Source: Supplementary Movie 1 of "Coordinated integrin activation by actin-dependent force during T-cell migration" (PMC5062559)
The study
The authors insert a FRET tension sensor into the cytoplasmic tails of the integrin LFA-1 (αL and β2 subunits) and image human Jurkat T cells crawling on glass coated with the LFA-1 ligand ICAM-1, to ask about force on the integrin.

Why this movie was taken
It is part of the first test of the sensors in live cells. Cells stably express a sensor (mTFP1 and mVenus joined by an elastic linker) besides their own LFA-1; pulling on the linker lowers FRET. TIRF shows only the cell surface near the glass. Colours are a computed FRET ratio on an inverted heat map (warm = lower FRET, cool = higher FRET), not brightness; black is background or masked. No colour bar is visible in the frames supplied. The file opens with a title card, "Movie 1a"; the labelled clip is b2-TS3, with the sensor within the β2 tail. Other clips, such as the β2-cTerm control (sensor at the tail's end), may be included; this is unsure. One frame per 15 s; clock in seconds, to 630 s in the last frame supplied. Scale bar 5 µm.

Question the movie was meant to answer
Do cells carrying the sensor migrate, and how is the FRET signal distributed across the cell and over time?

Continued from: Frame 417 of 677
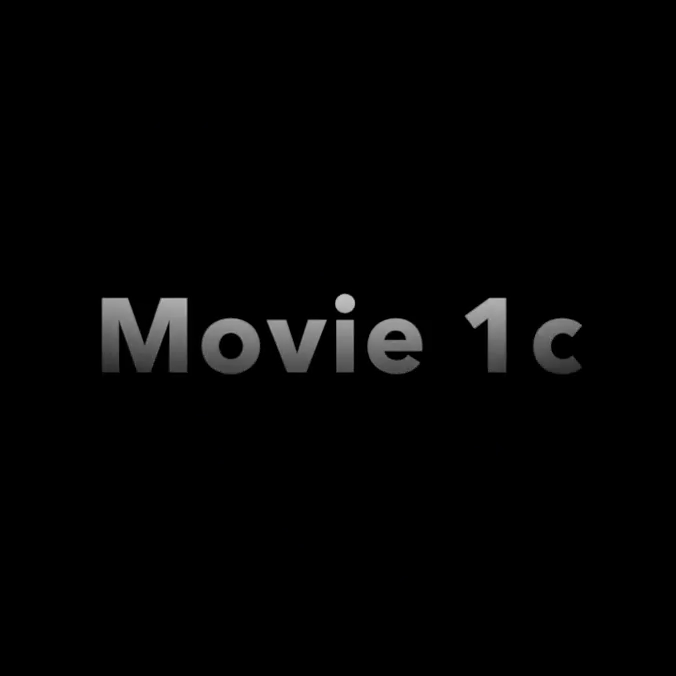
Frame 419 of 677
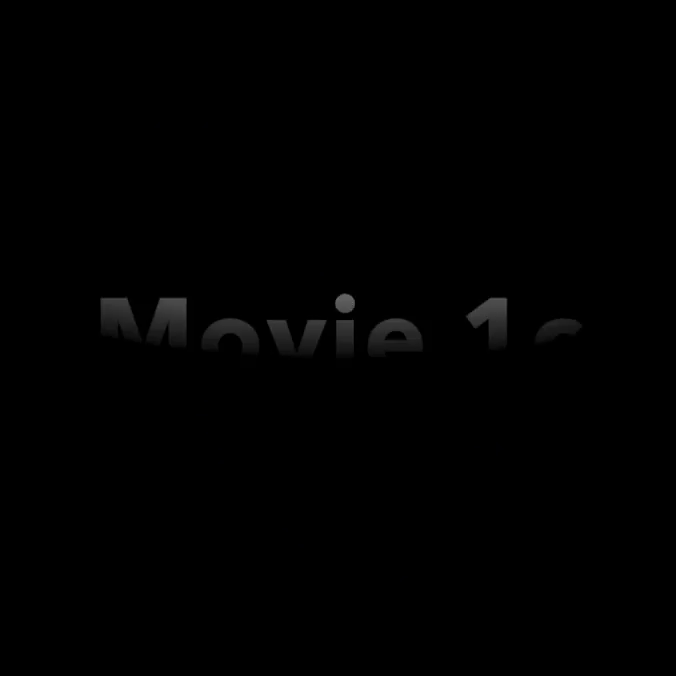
Still no T cell is in view: the "Movie 1c" card is fading out, and even with the frame brightened no contact, sensor label or clock can be made out. Nothing about LFA-1, adhesion or force has changed, and the dark field does not mean a detached cell or lost FRET.

The question for the next cell is unchanged: which tail, and which site in it, carries the sensor, and whether any low-FRET zone travels with an advancing front or stays under the body, as it did in the β2-TS8 cell.

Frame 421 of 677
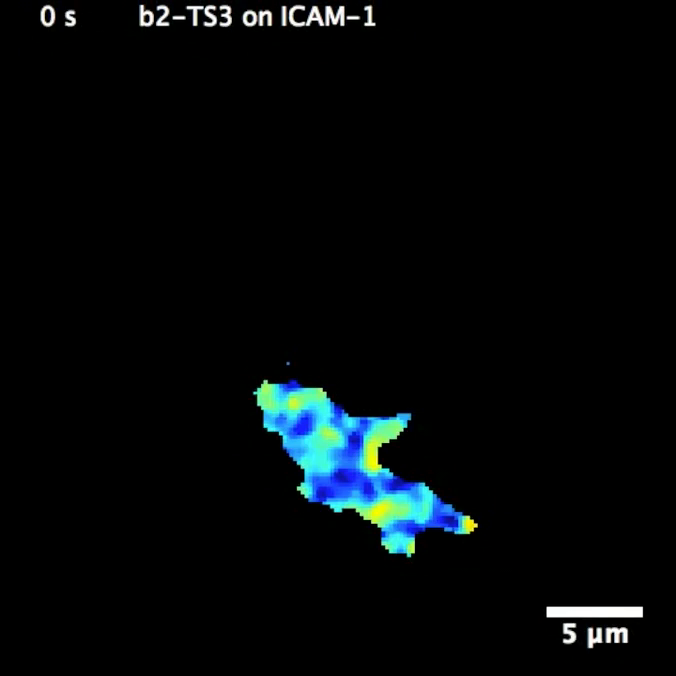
A third T cell now holds ICAM-1, and it carries β2-TS3, with the sensor inside the tail that binds talin and kindlin. Its contact is small and elongated, about 13 µm long and mostly 4–5 µm wide. One end is blunt; the other splits into a thin process and a stubby lobe, with a pointed side process between. This suggests a polarised cell, with the thin end perhaps a rear still held by LFA-1, but direction cannot be read from one time point.

β2-TS3 FRET is mottled: lower in parts of the blunt end, along the concave margin beside the side process, near the forked end and at the thin tip, and highest in a band across the middle. This lacks the β2-TS8 cell's large body-centred low-FRET zone. Loaded LFA-1 at both ends and along a taut edge could produce such a pattern, but edge ratios are noisy, so persistence as the cell moves is the test.

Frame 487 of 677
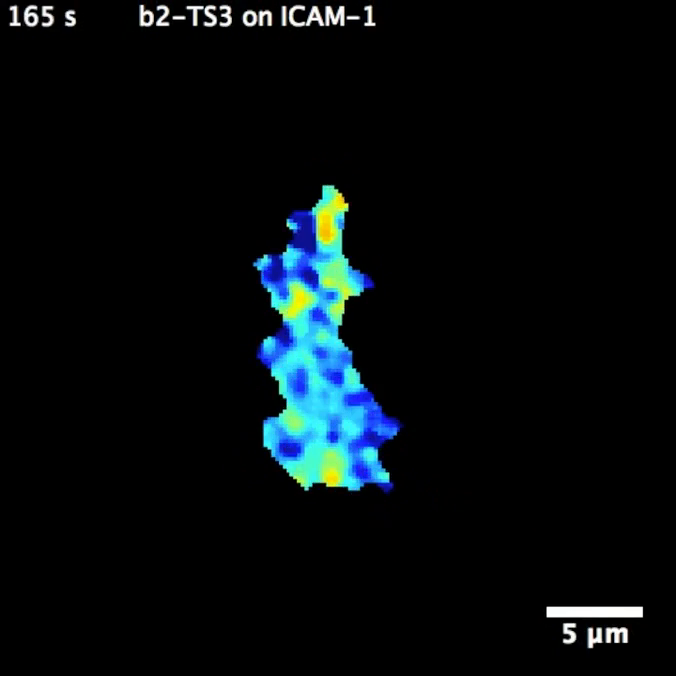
The T cell is now migrating, though not smoothly: its blunt end leads and its forked end is drawn in, which supports my guess that the thin end was the rear. The front turns and probes ahead with narrow processes, gaining about 6 µm by 105 s. At 120 s it loses that ground, dropping back 4–5 µm as contact area shrinks by nearly a third. At 135 s it touches down again as separate patches nearly 12 µm beyond its first margin, and these join the body by 165 s, leaving the contact about 16 µm long and the front about 10 µm ahead of its start. The rear loses its fork by 120 s and retreats only 3–4 µm. Membrane probably arches off the glass and back on as actin pushes it forward, and gains LFA-1 contact before the span between settles onto ICAM-1.

β2-TS3 FRET stays mottled, and the pattern is almost unrelated from one 15 s frame to the next, so most spots are noise or loads too brief to follow. A strip in the leading process at 165 s may be either. More persuasive is the side process: it stays nearly fixed to the glass as the cell moves past, and its lower FRET at 105 and 135 s is gone by 150 s, perhaps an anchored LFA-1 site losing load. No low-FRET zone yet travels with the front.

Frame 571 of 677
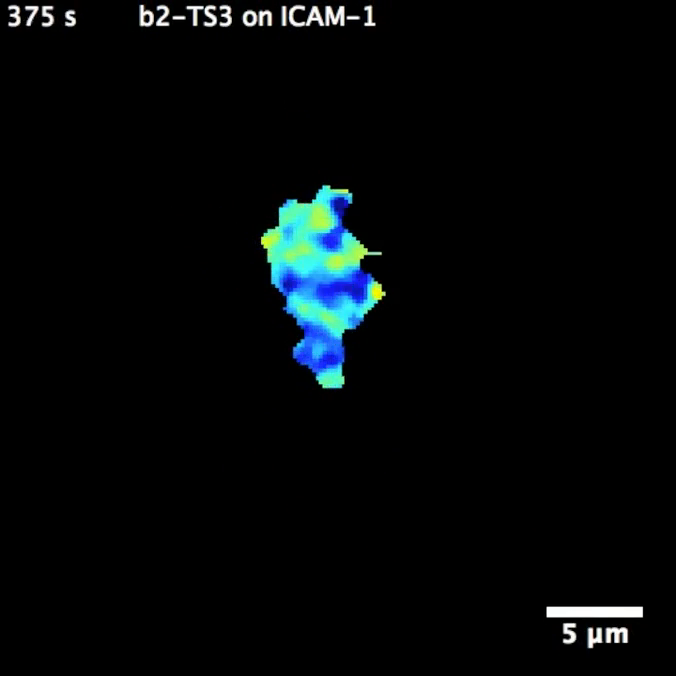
The T cell stalls and then gathers itself in: its rear comes forward but its front gains no lasting ground. The contact stays mostly 15–18 µm long until 330 s, while its rear half thins from about 6 to 3 µm. At 285 s a separate patch touches down about 4 µm ahead of the front and joins it by 300 s, again contact ahead of the connecting membrane. Both ends then withdraw about 3 µm between 330 and 375 s, leaving a contact about 10.5 µm long. Weak front adhesion plus myosin contraction, with LFA-1 release behind, could produce this, though the tip may simply have lifted from the glass.

A thin side process, out at 180 s and forked at 195 s, becomes a wedge by 270 s and is largely absorbed by 375 s. Its β2-TS3 FRET is low along the strand at 180–195 s, high at 210–240 s, low again at 255 s and high at 270 s, so it does not simply follow the process's width; noise in thin membrane is the safer reading.

Lower-FRET spots recur near the leading process. More lasting is a lower FRET along one flank of the rear than along the other, present in most frames from about 210 to 330 s as the rear draws forward. This might be LFA-1 loaded before release, but without the control that remains a guess.

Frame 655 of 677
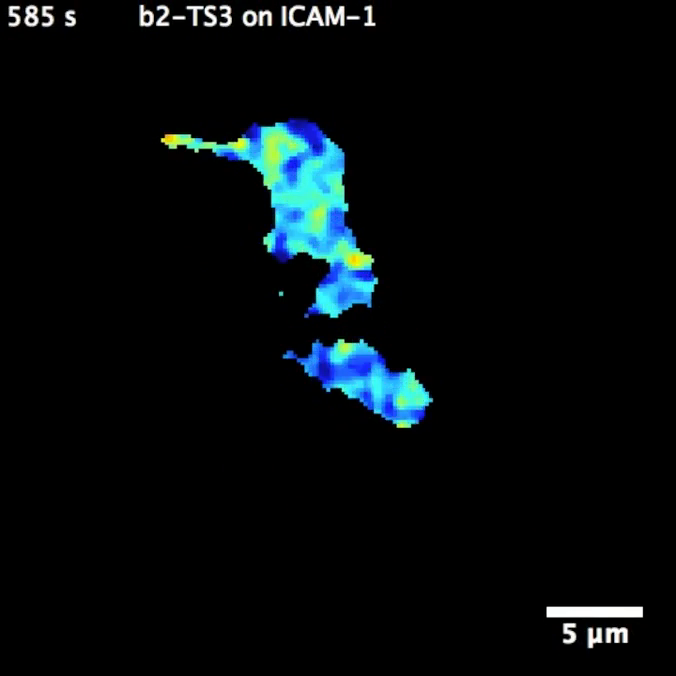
The T cell reverses its gathering-in and stretches between two ends, so the earlier withdrawal was transient. Contact length returns from about 10.5 to 15 µm by 405 s, mostly at the broader end and within 15 s; regaining ground this fast favours membrane lifting and resettling over complete regrowth. Both ends then hold nearly still while the narrower half widens, suggesting LFA-1 anchorage without a dominant rear.

At 555 s the lower end suddenly sends a lobe about 4 µm sideways, and by 570 s most of its old footing has gone and the mid-contact has opened; the gap persists at 585 s. Actin pushing to the side while older contacts let go probably arched the middle off ICAM-1; these frames cannot show that the cell has split. At the opposite end, a thin process appears as separate patches from 525 to 555 s, is missing at 570 s and returns as a continuous strand about 4.5 µm long at 585 s. It may touch down distally before its connecting membrane settles, or weak thin membrane may drop in and out of the mask.

β2-TS3 FRET remains mottled. The process is mixed in its early patches and low at its tip at 585 s. Another low spot appears on one flank at 525–540 s and again at 585 s, beside the gap, and could be a loaded LFA-1 site. Both lie at edges, where ratios are noisy.

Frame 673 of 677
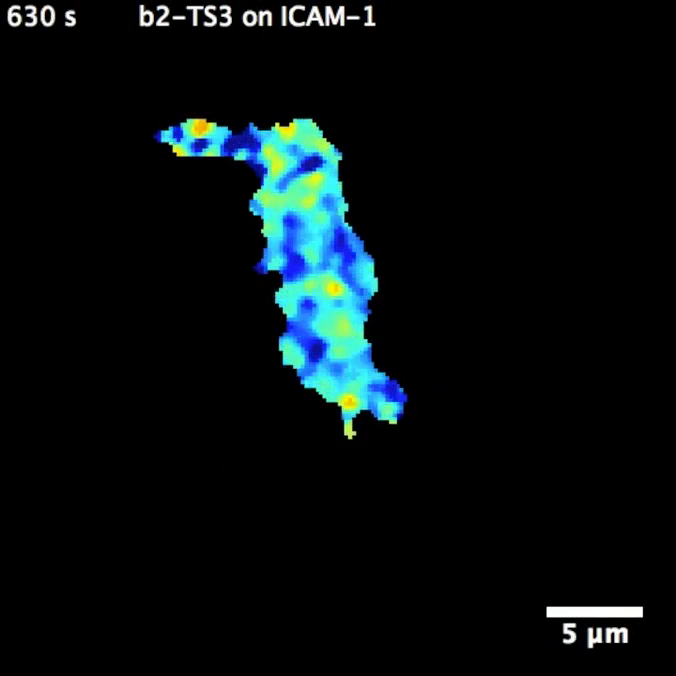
The T cell restores a continuous grip on ICAM-1, which supports the view that its body had arched off the glass rather than split. The gap is still open at 600 s but closed across several micrometres by 615 s, fast enough to favour suspended membrane resettling over new growth. Both ends stay nearly in place, so the cell again ends stretched without a dominant rear.

The side process at the broader end thickens from about 0.7 to 1.6 µm with almost no lengthening, suggesting thin touchdown followed by broader, LFA-1-supported contact. Its β2-TS3 FRET is lowest at 600 s, mostly high at 615 s as it broadens, and mixed at 630 s. Swings this large between 15 s frames fit thin-membrane noise at least as well as brief load. The flank spot beside the gap also fades by 600 s, weakening its reading as a loaded site. A new thin process at the opposite end has moderately lower FRET.

This cell migrated briefly, but no low-FRET zone travelled with its front; without the β2-cTerm control, tension remains unproven.

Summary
LFA-1 bonds with ICAM-1 hold a T cell to the glass, actin probably pushes its membrane forward, and a rear must release for it to advance. Three cells show that this cycle is easily interrupted.

The αL-TS2 cell crawled until about 75–90 s, then spread in a burst at 135–165 s, with αL FRET mostly high. The β2-TS8 cell extended an arm (225–285 s) that broadened by 420 s. Its opposite end retracted after 375 s but re-extended after 525 s, so the body travelled little. A low-FRET zone formed under the body at 45–90 s and persisted while most protrusions kept high FRET.

The β2-TS3 cell migrated in fits until about 165 s, losing and regaining its front's contact at 120–135 s, then stalled, shortened by 375 s and re-stretched by 405 s. Its middle had come off the glass by 570 s and resettled by 615 s. Its FRET was mottled, with mostly short-lived lower-FRET spots.

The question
The movie answers the question partly. Cells carrying each sensor adhere and protrude, but migration is brief: αL-TS2 at 0–75 s (frames 45–99) and, most clearly, β2-TS3 at 0–165 s (frames 421–487). Their own LFA-1 may support this.

FRET is uneven: mostly high for αL-TS2 (to frame 135), with a lasting low zone under the body for β2-TS8 (frames 241–385), and mottled for β2-TS3 (frames 421–673), where the pattern is almost unrelated from one 15 s frame to the next. No low-FRET zone travels with a front. Slow trends need caution: in another β2-TS8 clip of the study, the ratio drifts strongly toward lower FRET unless bleaching is corrected. With one cell per sensor, the position of site 8 not stated and no β2-cTerm clip identified here, neither tension nor a difference between αL and β2 is established. In the group's later account, forces of 1–6 pN on the β2 tail were measured in this study [PMC5725580]; this movie alone does not show that.

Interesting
1. The β2-TS3 cell's protrusions often touch down as separate patches before joining the body (135–165 s, 285–300 s and, less clearly, 525–585 s). The cell may arch forward and gain distal grip first. Confidence is moderate, because masking could break up thin membrane. A membrane dye imaged by TIRF and volumetric microscopy would test this.

2. The β2-TS8 low-FRET zone stays under the body, drifting about 3 µm with it, while the ends reshape. Its ratio is nearly constant inside and recovers in uniform steps, and another β2-TS8 cell in the study lacks it. A dense or internal sensor pool that saturates the detector is more likely than a focal zone of loaded LFA-1. Confidence in the zone is high, in load low. The raw donor and acceptor images would settle saturation; lifetime imaging with the tail-end control and acute actin disruption would test load.

3. One flank of the β2-TS3 cell's rear keeps lower FRET than the other in most frames from about 210 to 330 s, as the rear draws forward. LFA-1 there may be loaded before it lets go. Confidence is low: this is one cell, edges are noisy, and most other spots last one frame. Comparing rear flanks matched for intensity in β2-TS3, tail-end control and talin-binding-mutant cells would test this.

